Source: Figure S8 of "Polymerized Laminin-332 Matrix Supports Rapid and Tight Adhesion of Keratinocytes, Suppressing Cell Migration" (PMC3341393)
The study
Laminin-332 (Lm332) is a basement membrane protein of the skin. The authors compare Lm332 matrix that cells have deposited on a culture plate with purified Lm332 protein coated on a plate, and test how human keratinocytes behave on each.

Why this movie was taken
It is one of a pair of migration-assay movies, the other being on a plate coated with 1.0 µg/ml purified Lm332. Here, according to the caption, normal human keratinocytes from neonatal foreskin are on matrix left by HEK293 cells overexpressing Lm332; those HEK293 cells were removed beforehand. Keratinocytes were plated in growth medium in 24-well plates, pre-incubated for 1.5 h at 37°C, then filmed by time-lapse video for 5.5 h. Single panel, apparently phase contrast, no fluorescent marker. No clock, scale bar or label is visible in the frames supplied; frame interval is not given. The substrate is known only from the caption and file number.

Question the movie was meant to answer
How do keratinocytes move, if at all, on deposited Lm332 matrix, and what shapes do they take?

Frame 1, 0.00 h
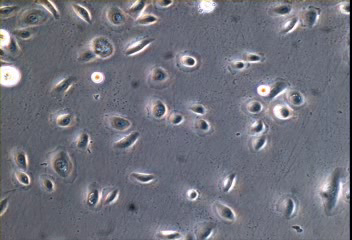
These are human epidermal keratinocytes, the cells that crawl across a wound bed to close skin, seated on laminin-332 that HEK293 cells left on the plate. In other work, keratinocytes bind this protein mainly through two integrins: α3β1, which connects to actin and supports spreading and crawling, and α6β4, which connects to keratin and builds stable, hemidesmosome-like anchors. Crawling requires Rac-driven actin growth to push out a lamella on one side while adhesions release on the other. The movie tests whether laminin in its cell-deposited form, probably assembled and accompanied by other secreted proteins, lets that cycle run.

After 1.5 h of pre-incubation, most cells have already attached and begun to spread: their bodies are phase-dark and many are ringed by a thin, pale lamella. Some lamellae surround the cell fairly evenly, while others lie mostly to one side of an elongated or crescent-shaped body, suggesting that front and rear are already set in part of the population. A few round, highly refractile cells are unattached, weakly attached or possibly dying. Most keratinocytes sit singly or in pairs, with open matrix to move into. A single frame cannot show whether the polarised cells are moving.

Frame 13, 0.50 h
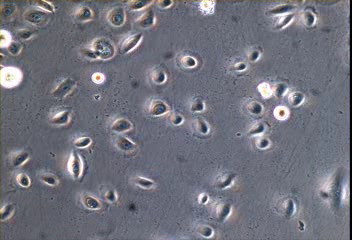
The keratinocytes are remodelling and turning on the deposited matrix, but most travel less than a body length in this half hour. Several cells swing their long axis or change which side the lamella occupies, so front and rear are still being reset, probably as Rac-driven protrusion shifts around the cell edge.

The clearest traveller is a large, broadly spread cell at lower left. It pulls in its lamella between about 0.08 and 0.25 h, becomes a thicker, brighter-edged spindle, and moves sideways toward the field centre, broadside to its long axis. Adhesion release with myosin contraction would explain this fast narrowing. Its adhesions are evidently not locked in place, although this does not identify the integrin involved.

In the right-hand cluster, one attached cell loses its lamella and becomes a refractile sphere, either entering mitosis or detaching. The round cell beside it elongates from about 0.37 h and is lumpy and roughly two-lobed by 0.50 h. Anaphase followed by a furrow, with the cortical blebbing common at that stage, fits this sequence well; death by blebbing remains possible.

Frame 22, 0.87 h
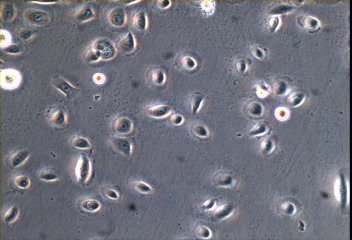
The keratinocytes are still repolarising more than travelling: most turn or reshape in place and move less than a body length. The clearest case is the flat cell at upper left. It pulls in its long diagonal ends, becomes compact by about 0.6 h, then re-extends almost at right angles by 0.66 h and holds that axis. So one axis collapses before another stabilises, probably as actomyosin contracts the old ends while Rac-driven protrusion is re-sited.

The large spindle cell keeps creeping broadside toward the field centre, with a thin, ragged lamella along its leading long side. The wide cell at the right edge likewise narrows to a crescent and shifts outward. Protrusion along a long side with release opposite would explain both.

In the right-hand cluster, the lumpy cell keeps two lobes until about 0.62 h and is more compact by 0.70 h. At 0.87 h one part of it abruptly loses its refractility and flattens beside its spread neighbour, while the rest stays small and bright. Two daughters of a division, one readhering before the other, would look like this, so division is now likelier than death.

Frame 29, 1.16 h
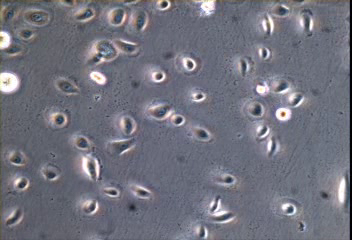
The keratinocytes keep re-choosing their axis, and the deposited matrix still lets them release and re-spread within minutes. The cell touching the large granular cell shows this best: its upright, pointed body flattens and broadens by 0.91 h, then extends nearly at right angles by 1.16 h. A mid-field spindle instead shortens into a compact cell by 0.99 h. Local actomyosin contraction, followed by protrusion at a new site, would explain both. The flat upper-left cell keeps its axis but becomes lens-shaped.

The large spindle continues inward broadside while tilting, so its direction has persisted across intervals; most other cells stay near their starting places.

The isolated round cell at upper left elongates from about 1.08 h, and its centre stretches with it. That suits anaphase in a rounded mitotic cell, although no furrow or separate daughters are clear yet. In the right-hand cluster, the small bright cell is round again by about 0.95 h, with a thin flattened piece still pressed against it. This suits a refractile daughter beside a flatter sister better than a collapsing cell, though the two are too close to separate with confidence.

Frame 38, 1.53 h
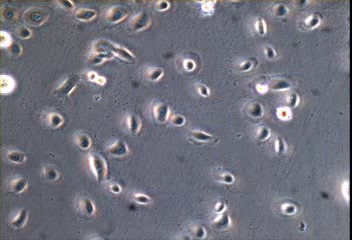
The round upper-left cell furrows, confirming that its earlier stretching was anaphase. A waist appears by about 1.28 h, and by 1.53 h two small, bright lobes lie side by side, still rounded and still joined at the waist. An actomyosin ring presumably drives the pinch; final separation cannot be seen, and respreading would require the lobes to rebuild their matrix adhesions.

Elsewhere, repolarisation still outpaces travel. The flat cell just below the dividing one pulls in its ends by 1.28 h, then extends nearly at right angles by 1.41 h and narrows, its second such switch. The larger cell of the central pair also turns upright while keeping contact with its small neighbour, so that contact does not fix its axis. Near the bottom, a crescent cell broadens into a fan between 1.28 and 1.41 h. One upper mid-field cell instead widens its lamella all around its body, spreading without choosing a front.

The large spindle again advances broadside, slowly, its direction now persistent over successive intervals, so these cells differ in how stably they hold a front.

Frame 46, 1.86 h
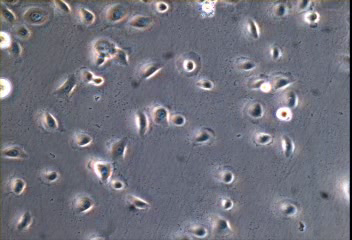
The two daughter cells begin to re-enter interphase at different rates. The upper-left daughter loses its bright rounded profile by about 1.65 h and shows a faint thin margin by 1.86 h, whereas its sister stays refractile and attached to it. Flattening suggests renewed matrix adhesion, so the deposited laminin probably supports respreading soon after cytokinesis.

The large spindle now breaks its persistent run: it shortens from about 1.65 h, then becomes triangular by 1.82 h with a ragged lamella toward its former rear. Even this stable traveller can lose its axis, probably by contraction and a new protrusion site. Meanwhile, the upright mid-field cell advances broadside toward the central pair as a crescent, and the upper mid-field cell lengthens into a crescent with a broad lamella opposite a sharp, straight edge.

Near the bottom, the small bright cell separates from its fan-shaped neighbour, so that contact is reversible. The elongated upper-right cell rounds up by 1.86 h; retraction or early mitosis could explain it.

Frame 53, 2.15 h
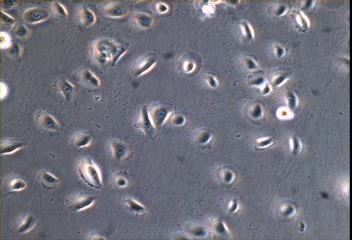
The large spindle completes a reversal. By 1.98 h it has re-formed a lens shape from its triangular stage, and it then moves broadside away from the field centre, its ragged lamella now leading from the former rear and its small round neighbour left behind. Protrusion probably shifted to that side while the old front lost its adhesions.

The upright mid-field cell reaches the central pair, narrows and lies along the larger cell by 2.15 h; whether they have built a junction cannot be seen.

The second lobe of the upper-left division loses its bright rim by about 2.11 h, so both halves now flatten. They do so inside one smooth shared outline, their dark bodies drawn together and the notch between them filling in, so this may be a failing separation rather than two sisters respreading.

The rounded upper-right cell re-elongates from about 1.98 h without dividing, making transient retraction likelier than mitosis. In the right-hand cluster, the small bright cell darkens from 2.07 h and looks attached by 2.15 h, beside a flat spindle already spread next to it. Two attached cells now occupy the place of the one rounded cell seen at the start, which supports division with the daughters readhering more than an hour apart.

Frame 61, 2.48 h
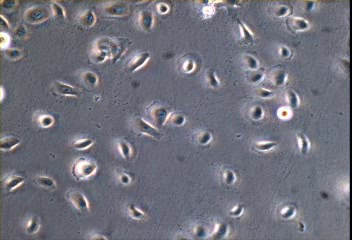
The upper-left division now appears to fail: its two dark bodies close up within their common outline, and by about 2.48 h the notch is gone and they form a single oval. Regression of the furrow, which would leave one binucleate cell, explains this better than two sisters overlapping, although nuclei cannot be counted here. In human hepatocytes, furrows regress late in this way when the membrane loses its hold on the midbody (PMC11090133); the cause in this cell is unknown.

The large spindle gives up its axis while keeping its outward front. Its ends draw in from about 2.32 h and the cell is a compact, bright dome by 2.44 h, yet the ragged lamella persists on the side away from the field centre and the body creeps that way. Actomyosin contraction probably shortens the cell while adhesion and protrusion survive on one edge.

Its lower neighbour broadens by 2.27 h, then re-extends nearly at right angles by 2.44 h. A flat, pointed upper-left cell likewise turns from upright to sideways between 2.36 and 2.48 h. The cell that joined the central pair swings away from its larger partner but still touches it near one end, so the earlier alignment was not a fixed junction. The left-hand oval cell rounds and brightens from 2.36 h, either retracting or entering mitosis. In the right-hand cluster, the small cell that had darkened lengthens into a flat spindle and separates from its flat neighbour, the probable sister.

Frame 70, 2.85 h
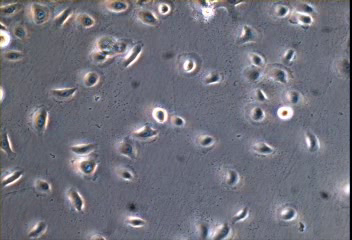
The keratinocytes keep cycling between contraction and respreading, and one such cycle settles an earlier question. The left-hand oval cell, rounded at 2.48 h, re-extends as an upright lens by 2.65 h and is large and flat by 2.85 h without dividing, so it had retracted rather than entered mitosis.

The larger cell of the central pair now does the opposite: it draws in its lamella and is compact and bright-rimmed by 2.81–2.85 h, from either retraction or mitotic entry. The cell that had lain along it turns sideways and shifts clear, so that contact was only temporary.

The large spindle flattens again from its dome, with a straight edge toward the lower right by about 2.65 h. Its outward travel stalls as its lamella meets the spindle-shaped neighbour above; contact may be limiting protrusion, though it was already slowing. The pointed upper-right cell broadens into a triangle, and the upright cell near the centre flattens, both probably by adding protrusions at new sites.

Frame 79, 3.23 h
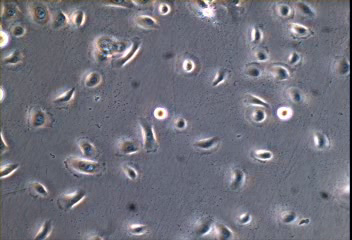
The larger cell of the central pair completes its rounding: by about 2.98 h it is a smooth refractile sphere, and it stays so without a waist through 3.23 h. Full, sustained rounding makes mitotic entry likelier than the brief retractions seen elsewhere, but detachment remains possible.

Its former partner pulls in its sideways ends, becomes triangular by 2.98 h and extends upright from about 3.06 h. The large spindle re-elongates sideways with ragged lamella around its edge, spreading more than travelling. Its upper neighbour shortens by 3.06 h and turns upright, so their contact pins neither cell.

Contraction and spreading also follow each other elsewhere. A lower-left cell compacts at 2.98 h and re-extends nearly at right angles by 3.14 h, while an upright left-hand cell spreads all around, losing its clear front. In the right-hand cluster, a narrow cell fans a lamella out behind a sharp straight edge by 3.06 h. Adhesions to the deposited matrix still turn over quickly, but this turnover mostly re-aims cells rather than carrying them far.

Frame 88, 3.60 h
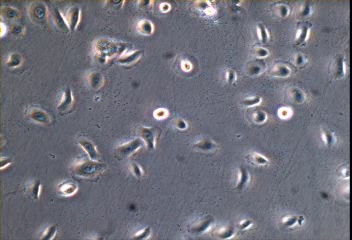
The rounded cell of the central pair probably enters anaphase: after staying spherical since about 2.98 h, it stretches sideways into a bright oval by 3.60 h. This strengthens the mitotic reading over detachment, although no furrow is visible yet.

A lower-left cell contracts quickly, losing its broad lamella from about 3.35 h and becoming a bright, compact body by 3.47 h. Either retraction or mitotic entry could explain this, and similar cells have re-extended before. Nearby, the left-hand cell that had spread all around regains an oblique axis by 3.47 h, so losing a clear front was temporary.

The large spindle's upper neighbour lengthens, bends and meets it end-on by about 3.39 h. They remain in contact while the spindle loses its sharp upper edge and broadens. The mid-field upright cell shortens from 3.56 h as its elongating neighbour reaches it. The upper-right oval also turns upright by 3.60 h. Contacts are increasing locally, but most cells still re-aim more than they travel.

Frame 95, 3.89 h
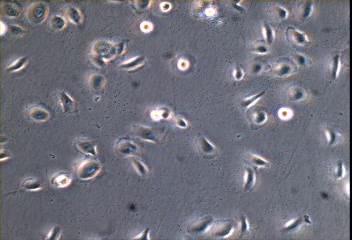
The rounded cell of the central pair divides, confirming mitosis: a waist appears by 3.64 h, about 0.65 h after full rounding. The daughter nearer the old partner darkens and begins to flatten by 3.89 h while its sister stays bright, the same staggered recovery seen in the earlier division. A cell near the top rounds into a smooth, refractile sphere by 3.64 h and stays so, probably entering mitosis too.

The meeting pair in mid-field re-aims and parts. The upright cell compacts by 3.64 h, then respreads sideways with a broad, thin lamella by 3.80 h; its neighbour shortens from about 3.80 h and extends a ragged lamella away from it. Contact inhibition of protrusion could explain this, but lone cells make similar switches: the far-left compact cell stretches into an oblique spindle by 3.72 h. The large spindle contracts to an oval as its upper neighbour spreads outward, keeping only a narrow end close to it.

The bright lower-left cell never becomes spherical and keeps a thin margin, favouring retraction over mitosis.

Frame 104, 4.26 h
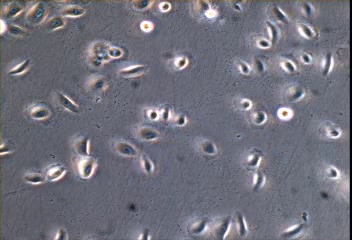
The cells that had drawn in now show that this state is reversible. The bright lower-left cell re-extends into an oblique oval by about 4.14 h without dividing, confirming retraction rather than mitosis. A refractile, round cell in the upper mid-field also darkens from about 4.14 h, probably flattening onto the matrix, again without a visible division. The second daughter from the central division loses its glare by about 4.05 h. Both sisters are now dark-bodied but small, so respreading is under way but incomplete.

The large spindle's upper neighbour swings from a triangle to upright by 4.14 h, with a straight, sharp edge opposite a broad lamella. A left-hand upright cell similarly turns oblique. Such straight edges probably mark actomyosin-supported rears, with Rac-driven protrusion opposite. The large spindle itself turns upright and contracts into a bright, compact body; retraction or early mitosis is possible. In the right-hand cluster, an oblique spindle shortens sharply by 4.22 h. Reshaping still exceeds travel.

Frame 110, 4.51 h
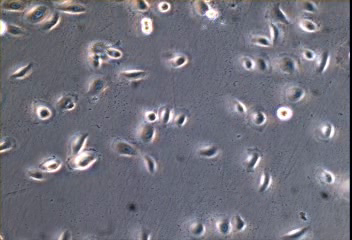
The rounded cell near the top now divides, confirming the mitosis suspected since 3.64 h. It stays spherical through 4.42 h, stretches by 4.47 h and has a clear waist between two bright lobes by 4.51 h. Anaphase spindle elongation and an actomyosin ring would explain this fast sequence after about 0.8 h of rounding. Its daughters have not yet begun to flatten.

The large spindle re-extends obliquely from its bright, compact state by 4.51 h, with ragged lamella at its margins and no division, so retraction now fits better than early mitosis. Its upper neighbour tilts but keeps its sharp, straight edge, turning without losing its apparent rear.

The left-hand oblique cell draws in its long end, becoming triangular by 4.38 h and compact by 4.51 h, while the oval cell beside it rounds. In the right-hand cluster, one cell instead flattens and spreads all around by 4.38 h. Contraction and spreading are thus still unsynchronised between cells, suggesting local control rather than a shared signal.

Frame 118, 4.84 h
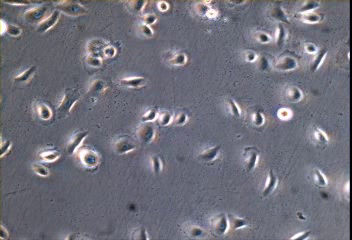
The division near the top now enters its recovery phase: two bright lobes persist to 4.63 h, then the upper daughter loses its glare by about 4.71 h and the lower by 4.80–4.84 h. Both are dark-bodied and still small at 4.84 h, another staggered recovery, probably as each rebuilds its adhesions to the deposited laminin. A clear notch remains between them, unlike the upper-left pair, which had merged into one outline.

The large spindle, broad with ragged lamella at both ends through 4.71 h, abruptly draws in and is compact and bright-rimmed by 4.80 h. It keeps a thin margin, so another actomyosin-driven retraction fits better than mitotic rounding. Its upper neighbour holds its sharp straight edge.

The left-hand compact cell does the reverse, gaining a straight edge by 4.63 h and extending obliquely with ragged lamella by 4.84 h. In the right-hand cluster, the cell that had spread all around now shows ragged lamella opposite a smoother edge, so it has re-chosen a front. The mid-field pair loses its thin contact by 4.63 h and draws apart, again without a lasting junction.

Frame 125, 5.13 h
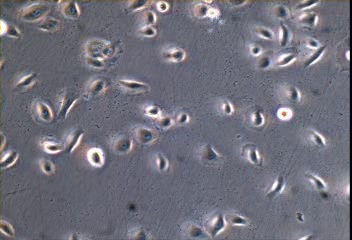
The large spindle contracts again, more completely than before. It draws out upright by 4.88 h and keeps ragged lamella at its edges through 5.05 h, then tilts, loses nearly all of that lamella and becomes a small, very bright oval by 5.13 h. Actomyosin contraction with wide adhesion release would explain this sudden step, but early mitotic rounding is now a real alternative. Its upper neighbour keeps its sharp straight edge.

The small round cell against the large granular cell does the opposite: its bright rim fades at 5.13 h, and ragged lamella fans out on its free side, suggesting renewed spreading. The daughters of the division near the top also lengthen along different axes, so polarity returns separately in each sister.

Elsewhere re-aiming continues. The central oblique spindle broadens into a triangle by 4.96 h, while a broad cell in the right-hand cluster narrows into an oblique spindle by about 5.09 h. An upper-left spindle shortens and flattens by 4.96 h. Most cells still travel little.

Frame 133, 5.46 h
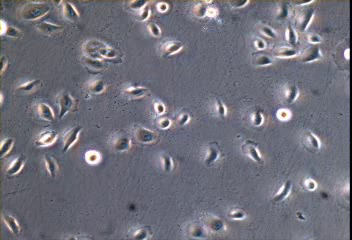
The large spindle now probably enters mitosis: it rounds from a bright oval into a smooth sphere by 5.25 h and stays so through 5.46 h. This sustained, complete rounding differs from its earlier retractions, but no waist has formed, so detachment remains possible.

A left-hand cell reverses polarity within one cell width. Its sharp straight edge dissolves from about 5.25 h, and a ragged lamella fans out on that side by 5.33–5.46 h, probably as Rac-driven protrusion replaces an actomyosin-held rear. In the division near the top, the lower daughter compacts at 5.29 h, then extends obliquely and leaves its sister, so that division ends in two separate cells. The small cell against the granular cell has lengthened, confirming respreading, while a lower-right spindle retracts abruptly to a bright, compact body by 5.42 h.

After almost 5.5 h, keratinocytes on this deposited matrix still release, re-aim and divide, but most travel little. How this compares with purified Lm332 cannot be judged from this field alone.

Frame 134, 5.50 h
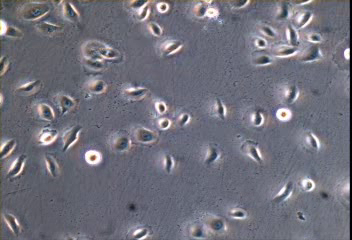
Within this last step of a few minutes, several keratinocytes shorten sharply while most hold their shape, so the fast phase of the cycle is again contraction. The left-hand cell that had just reversed its front draws in its upper end and pointed tail, becoming a compact triangle, but keeps ragged lamella on its new leading side. Its bright neighbour below pulls in one pointed end while a ragged lamella persists along its upper edge. Actomyosin contraction with local adhesion release would explain both, and the surviving lamella favours retraction over mitotic rounding. In the right-hand cluster, the long oblique spindle at the top likewise shortens to an oval.

The large former spindle stays a smooth sphere without a waist, about 0.25 h after rounding. The two dividing cells seen from the start of rounding took about 0.65 and 0.85 h to form a waist, and the upper-left one was round for over an hour, so the movie ends too soon to confirm mitosis. To the end, these cells release and re-aim on deposited matrix more than they travel.

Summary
Keratinocytes crawl by extending a lamella, probably Rac-driven, while adhesions release at a contracting rear. On this deposited matrix most cells were already attached at 0.00 h, and they cycled between contraction and respreading throughout, unsynchronised with one another. Turning in place dominated travel: the median cell shifted only about 0.15 of a body length in half an hour and about a third in 1.5 h, although the most mobile tenth of 1.5 h paths approached a full body length or more, which slowly rearranged neighbours. Some cells formed crescents or lenses with a ragged lamella along one long side and a sharp, straight edge opposite, then moved broadside. The large spindle shows the range: it moved inward until about 1.5 h, became triangular near 1.8 h, reversed by 2.15 h, contracted and re-extended repeatedly, and was a sphere by 5.25 h.

Four cells furrowed: probably one in the right-hand cluster near 0.5 h, then the upper-left, central and top cells, with waists by about 1.28, 3.64 and 4.51 h. Three left two cells, which darkened and flattened one before the other. The upper-left pair instead closed into one body by about 2.5 h and stayed single to the end. Contacts mostly formed and dissolved without fixing cell direction.

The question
The keratinocytes do move on the deposited matrix, but slowly and with frequent changes of direction. In the paired movie on purified Lm332, filmed for the same time, tracked cells shifted about four times as far: about 0.6 of a body length per half hour and 1.7 in 1.5 h. Those cells were also smaller in outline and brighter-edged, so less spread. Shapes on the deposited matrix are dynamic: crescents, lenses and fans with a one-sided lamella (1.53, 3.23 and 5.50 h), plus evenly spread cells and temporary compact forms. Wider spreading with less travel fits stronger adhesion; adhesion that is too strong is known to oppose migration (PMC3914815). Adhesion strength was not measured here, and rapid retraction shows the adhesions are not fixed. Each condition is one field, the deposited-matrix field is more than twice as crowded, and other proteins left by HEK293 cells may contribute, so the difference cannot be assigned to Lm332 form from these movies alone.

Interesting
First, shape and direction can separate. Near 2.4 h the large spindle compacted while its lamella kept leading on the same side. Front adhesions may outlast whole-cell contraction. I am moderately sure, from one clear cell. Imaging paxillin and a Rac sensor, with and without a myosin inhibitor, would test this.

Second, rounding has different outcomes. Two dividing cells took about 0.65 and 0.85 h from full rounding to a waist, yet one right-hand cluster cell rounded by about 0.4 h and was still spherical in place at 5.50 h, bulging now and then. Mitotic arrest, death or failed adhesion could explain it. The persistence is clear, the cause unknown. Labelled histone, a viability dye and a gentle wash would distinguish these.

Third, the upper-left furrow seems to regress, which would make a binucleate cell. I am fairly sure the two lobes become one body, less sure of two nuclei. In dermal fibroblasts, loss of β1 integrin or a soft matrix causes such failures (PMC4571092), so division may report on adhesion here, but one cell cannot show that the matrix is responsible. A nuclear and membrane label, counted on both substrates, would test it.

Fourth, the large granular cell holds one neighbour from the start and a second from about 1 h to the end, unlike most pairs. It may be a differentiating or senescent cell with stronger junctions; involucrin and E-cadherin staining would test this.

